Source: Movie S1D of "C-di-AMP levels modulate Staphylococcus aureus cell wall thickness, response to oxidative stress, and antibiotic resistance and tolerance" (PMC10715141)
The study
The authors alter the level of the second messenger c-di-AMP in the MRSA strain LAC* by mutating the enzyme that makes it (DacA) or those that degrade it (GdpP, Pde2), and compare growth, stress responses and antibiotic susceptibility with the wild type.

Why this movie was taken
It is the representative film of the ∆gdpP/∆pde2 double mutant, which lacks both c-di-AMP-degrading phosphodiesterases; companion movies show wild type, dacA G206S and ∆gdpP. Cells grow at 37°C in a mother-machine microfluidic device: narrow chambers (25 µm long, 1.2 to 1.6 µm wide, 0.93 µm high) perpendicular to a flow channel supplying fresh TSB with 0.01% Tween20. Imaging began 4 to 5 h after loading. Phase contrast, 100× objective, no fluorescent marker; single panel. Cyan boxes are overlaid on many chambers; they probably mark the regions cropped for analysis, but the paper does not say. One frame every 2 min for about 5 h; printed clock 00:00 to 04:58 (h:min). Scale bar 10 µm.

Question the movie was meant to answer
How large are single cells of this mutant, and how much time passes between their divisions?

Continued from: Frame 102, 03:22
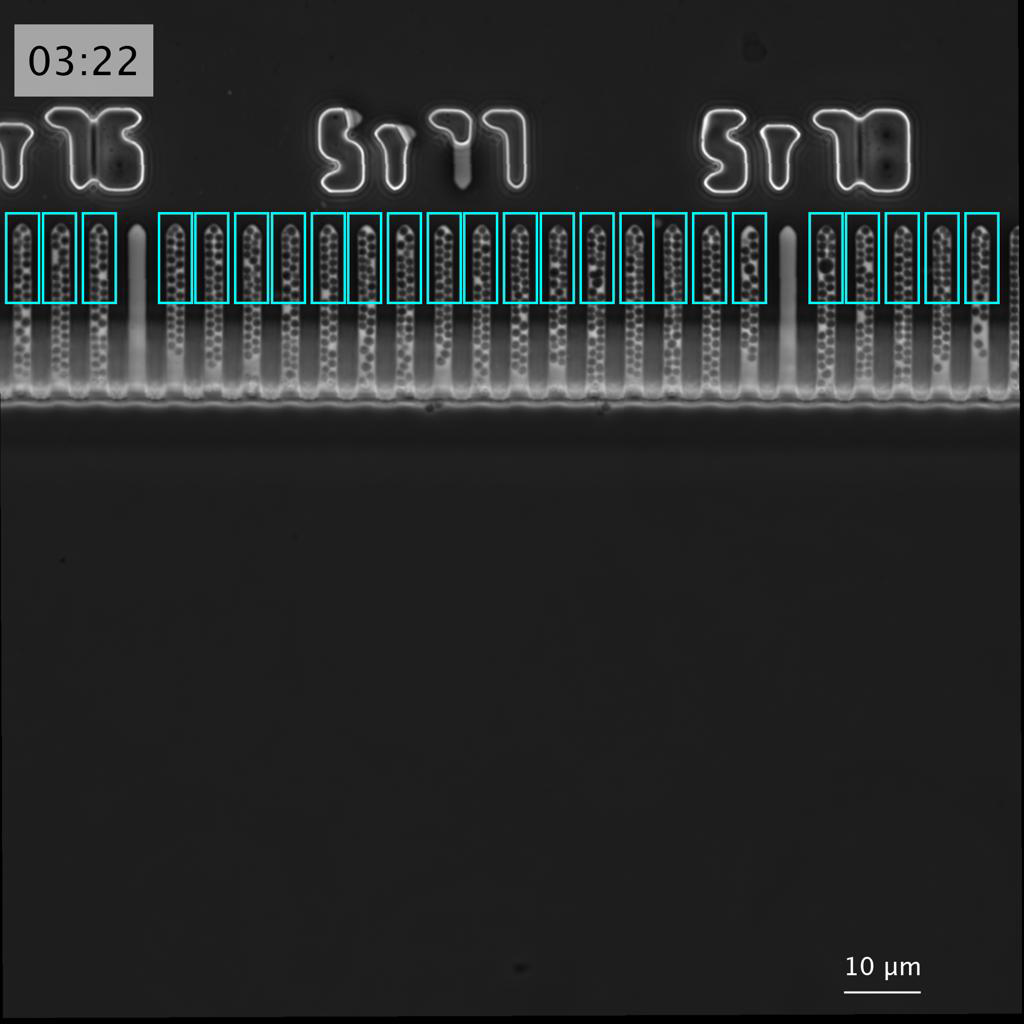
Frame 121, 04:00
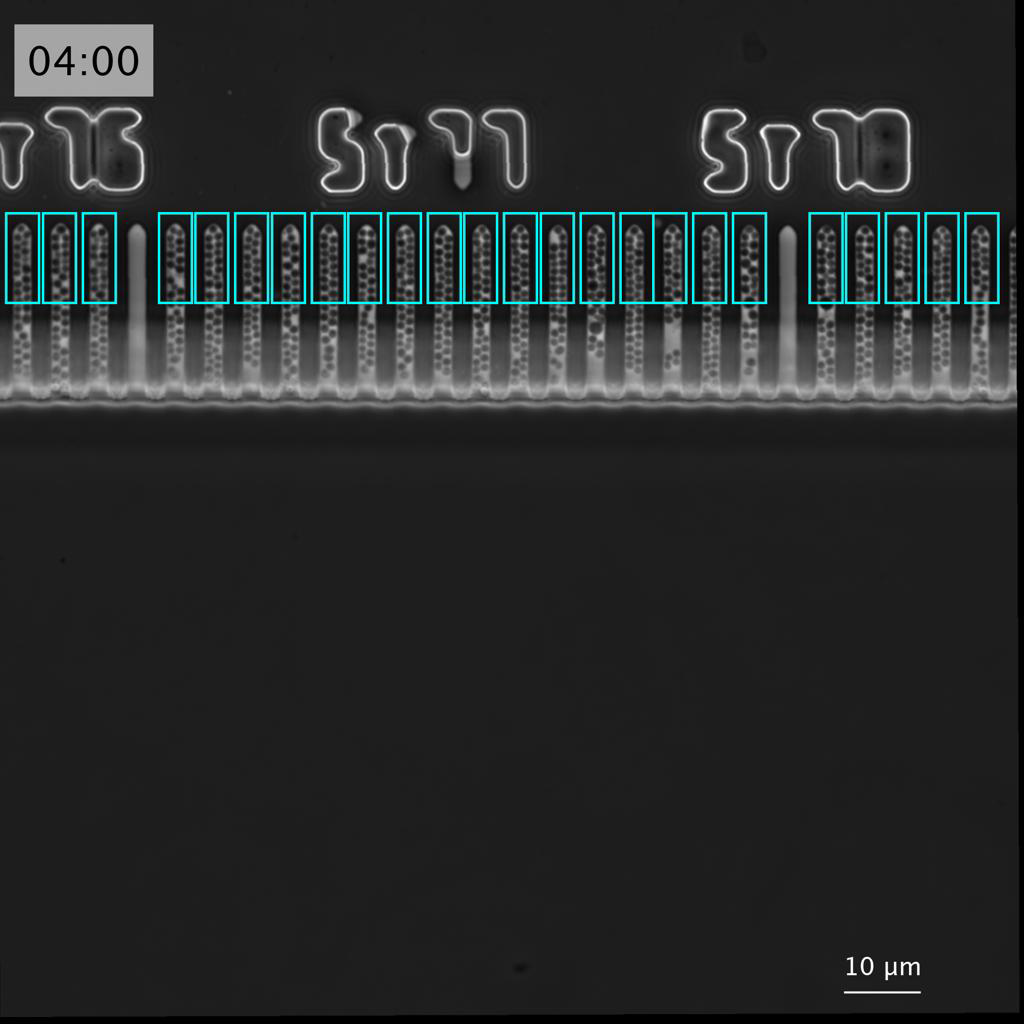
The giant just beyond the right empty chamber finally divides, unequally. Between 03:28 and 03:30 it shrinks from almost 2 µm to about 1.6 µm across, and a smaller, pale body appears against its inner side, where the giant had been. A late septum splitting off a small daughter fits best; loss of one half of a hidden pair could look similar. The cell had looked undivided for about 70 minutes, roughly twice the interval between ordinary divisions here.

The larger remainder stays round and dark and does not visibly divide again. It moves from about 7 to 9 µm from the closed end between 03:32 and 03:54, and lies near 10 µm by 04:00, partly hidden by the box outline. Small cocci fill the lengthening stretch behind it, so the cells there are still adding mass. The giant on the empty chamber's other side also remains single and is pushed outward. Four chambers before that one, a body from the earlier clump has swollen into another giant.

In the last boxed chamber, cells again reach near the mouth, but gaps along the file mean outward sliding probably contributes. Most cells remain small and phase-dark.

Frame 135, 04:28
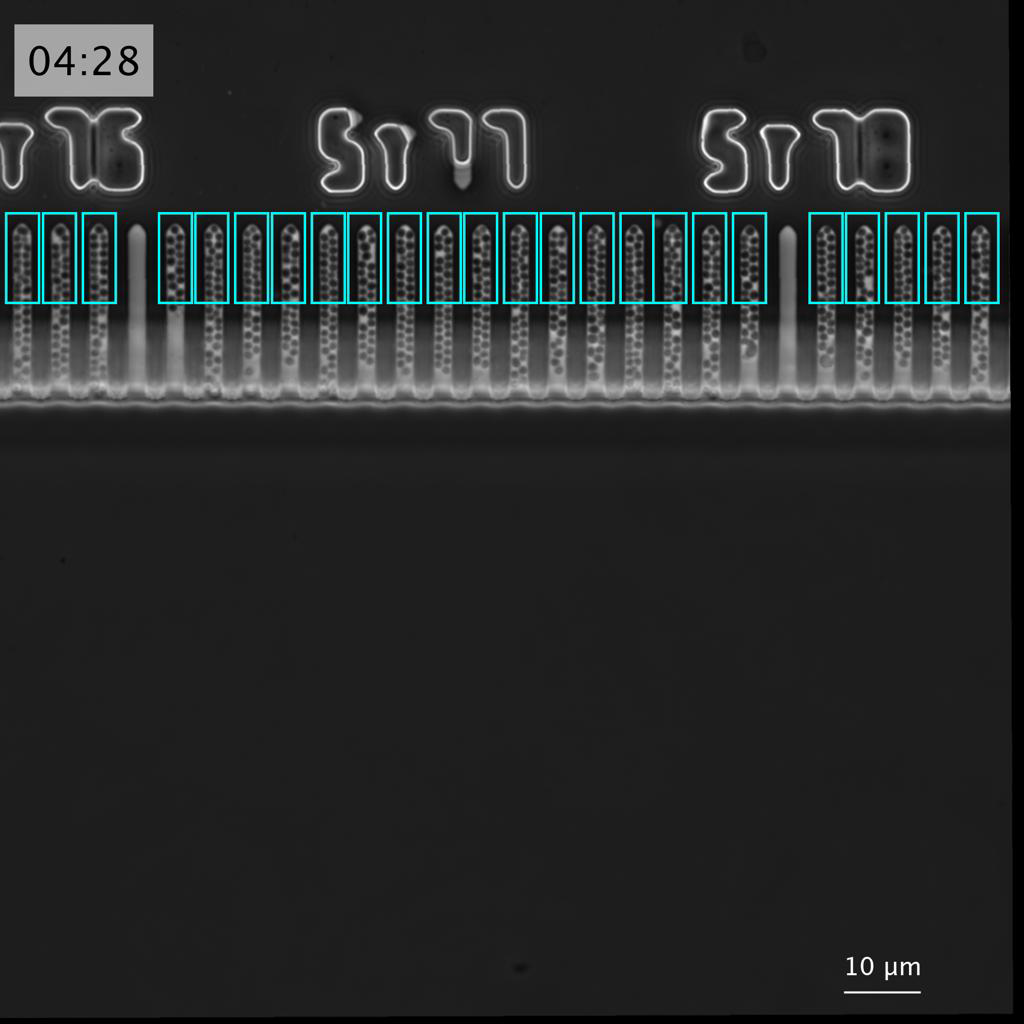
One of the mutant's giants now dies. Just beyond the right empty chamber, the large remainder of the divided giant is still dark at 04:16, but by 04:18 it has lost much of its darkness at almost the same place, leaving a pale, rough-edged ghost. Cells beside it stay dark, so the halo near the mouth cannot explain the change; its envelope probably ruptured and released dense cytoplasm. The small cocci behind keep pushing the ghost outward, from about 15 to 18 µm by 04:28.

The giant on the empty chamber's other side also fails. It is round at 04:20, dented at 04:22, and a paler crescent from 04:24, so it has either collapsed or divided very abnormally. Four chambers before that one, a third giant turns pale between 04:06 and 04:08 and may have lysed too. Oversized cells may therefore carry weak walls or misplaced septa, though nothing here reports either.

Between 04:04 and 04:28 the marker beyond the empty chamber moved from about 12 to 18 µm, which at constant packing suggests a mass doubling near 40 minutes. Beside the left empty chamber, the file loses its outer cells, probably to flow, and has not refilled by 04:28. Most cells stay small and intact.

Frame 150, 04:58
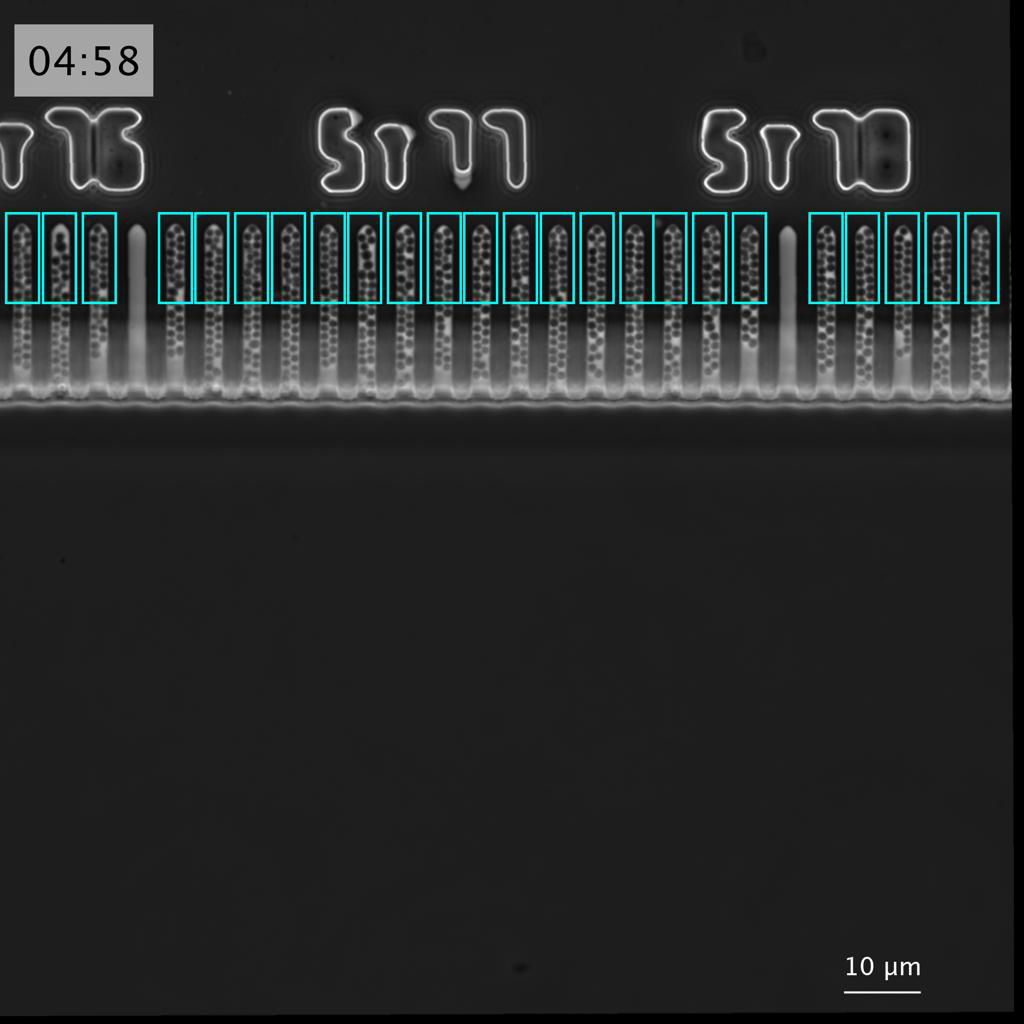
The mutant cells are still growing as the movie ends, and the file beside the left empty chamber now rebuilds after its earlier loss. It lengthens from about 11 to 17 µm between 04:28 and 04:58, with compact rows in its new outer stretch, so added mass explains this better than loosening. At constant packing, that suggests a mass doubling near 50 minutes, but remaining gaps make it rough.

The failed giants flanking the right empty chamber are gone by about 04:36: the ghost reaches the mouth at 04:32, and the crescent is last recognizable at 04:32. Export is likely for the ghost.

At the closed end of the second boxed chamber, a single coccus that had been swelling becomes two-lobed by 04:36. The lobes are unequal and remain joined to 04:58, when the pair is nearly 2.5 µm long, with the outer lobe still swelling. This is a visible division whose daughters have failed to part for over 20 minutes, or have stayed tightly stuck.

After about five hours, most cells remain small and phase-dark, and lysis is limited to rare cells. Losing both phosphodiesterases is therefore compatible with sustained growth here.

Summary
This *S. aureus* mutant, which cannot degrade c-di-AMP by either known enzyme, sustained growth for about five hours. Fresh medium fed the cocci, and expanding files pushed outer cells toward the flow, so occupancy stayed roughly steady as individual files emptied and refilled. At the closed ends, groups of neighbours swelled and darkened together, then became smaller, paler and more numerous within a few minutes, as at 00:18 to 00:24 and 02:06 to 02:08. These pulses are near-synchronous divisions. Abrupt shortening of files, as at 02:06 and 03:16 to 03:22, probably reflects escape.

A few cells became giants, up to almost 2 µm across, and divided late or abnormally. One became two unequal lobes at 01:14, another broke into clumped lobes at 03:06, and a third, single for about 70 minutes, split unequally at 03:30. The larger product of that last division lost its phase density between 04:16 and 04:18, best read as lysis, and the giant across the empty chamber collapsed or deformed at 04:22 to 04:24. Others were exported. Most cells stayed small and intact, so the mutant tolerates its expected high c-di-AMP, although the messenger was not measured here.

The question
The movie answers it in large part. Most cells are about 0.75 to 0.95 µm across (median near 0.9 µm) in the inner half of the chambers. By the same measure the companion wild type is near 1.15 µm and ∆gdpP near 1.0 µm; published diameters for this wild type and its *gdpP* mutant are 1.19 and 0.97 µm (PMC3164647). Phase halos and the 0.93 µm chamber height, which may flatten big cells, limit precision.

Division pulses at the closed ends recur about every 33 minutes (32 to 34 across 23 chambers), with no clear change between the first and second halves. The companion wild type and ∆gdpP both give about 26 minutes. The double mutant therefore probably divides more slowly as well as at a smaller size, in line with its slower early growth in other work (PMC5207132). File expansion gives a cruder mass doubling of roughly 35 to 50 minutes, because it assumes constant packing and no slippage. These are group intervals; full lineage tracking would be needed for the spread between single cells.

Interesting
1. Giants arise among small neighbours, divide late or unequally, and sometimes lyse. I am fairly sure of this. High c-di-AMP might occasionally block septation: in other work, ∆gdpP cells initiate division poorly and misplace penicillin-binding proteins (PMC13532199). But large cells also appear in the companion ∆gdpP and dacA G206S movies, so the giants are not specific to this mutant. Membrane and wall dyes, FtsZ and DNA labels, and matched counts across all strains would test this.

2. Cells near the closed ends keep dividing and pushing neighbours outward. Nutrients therefore probably reach the inner chamber adequately; I am moderately sure. Tracking growth rate by position, or varying medium concentration, would show whether growth slows with depth.

3. Some files contain larger cells than others at the same time. The likely reason is cell-cycle phase: cells at one closed end are close kin and divide nearly together, while chambers are out of step with one another. Lasting size inheritance or suppressor mutations need not be invoked, though slow differences between lineages remain possible. Comparing birth sizes across generations in the same chamber would separate phase from inheritance.

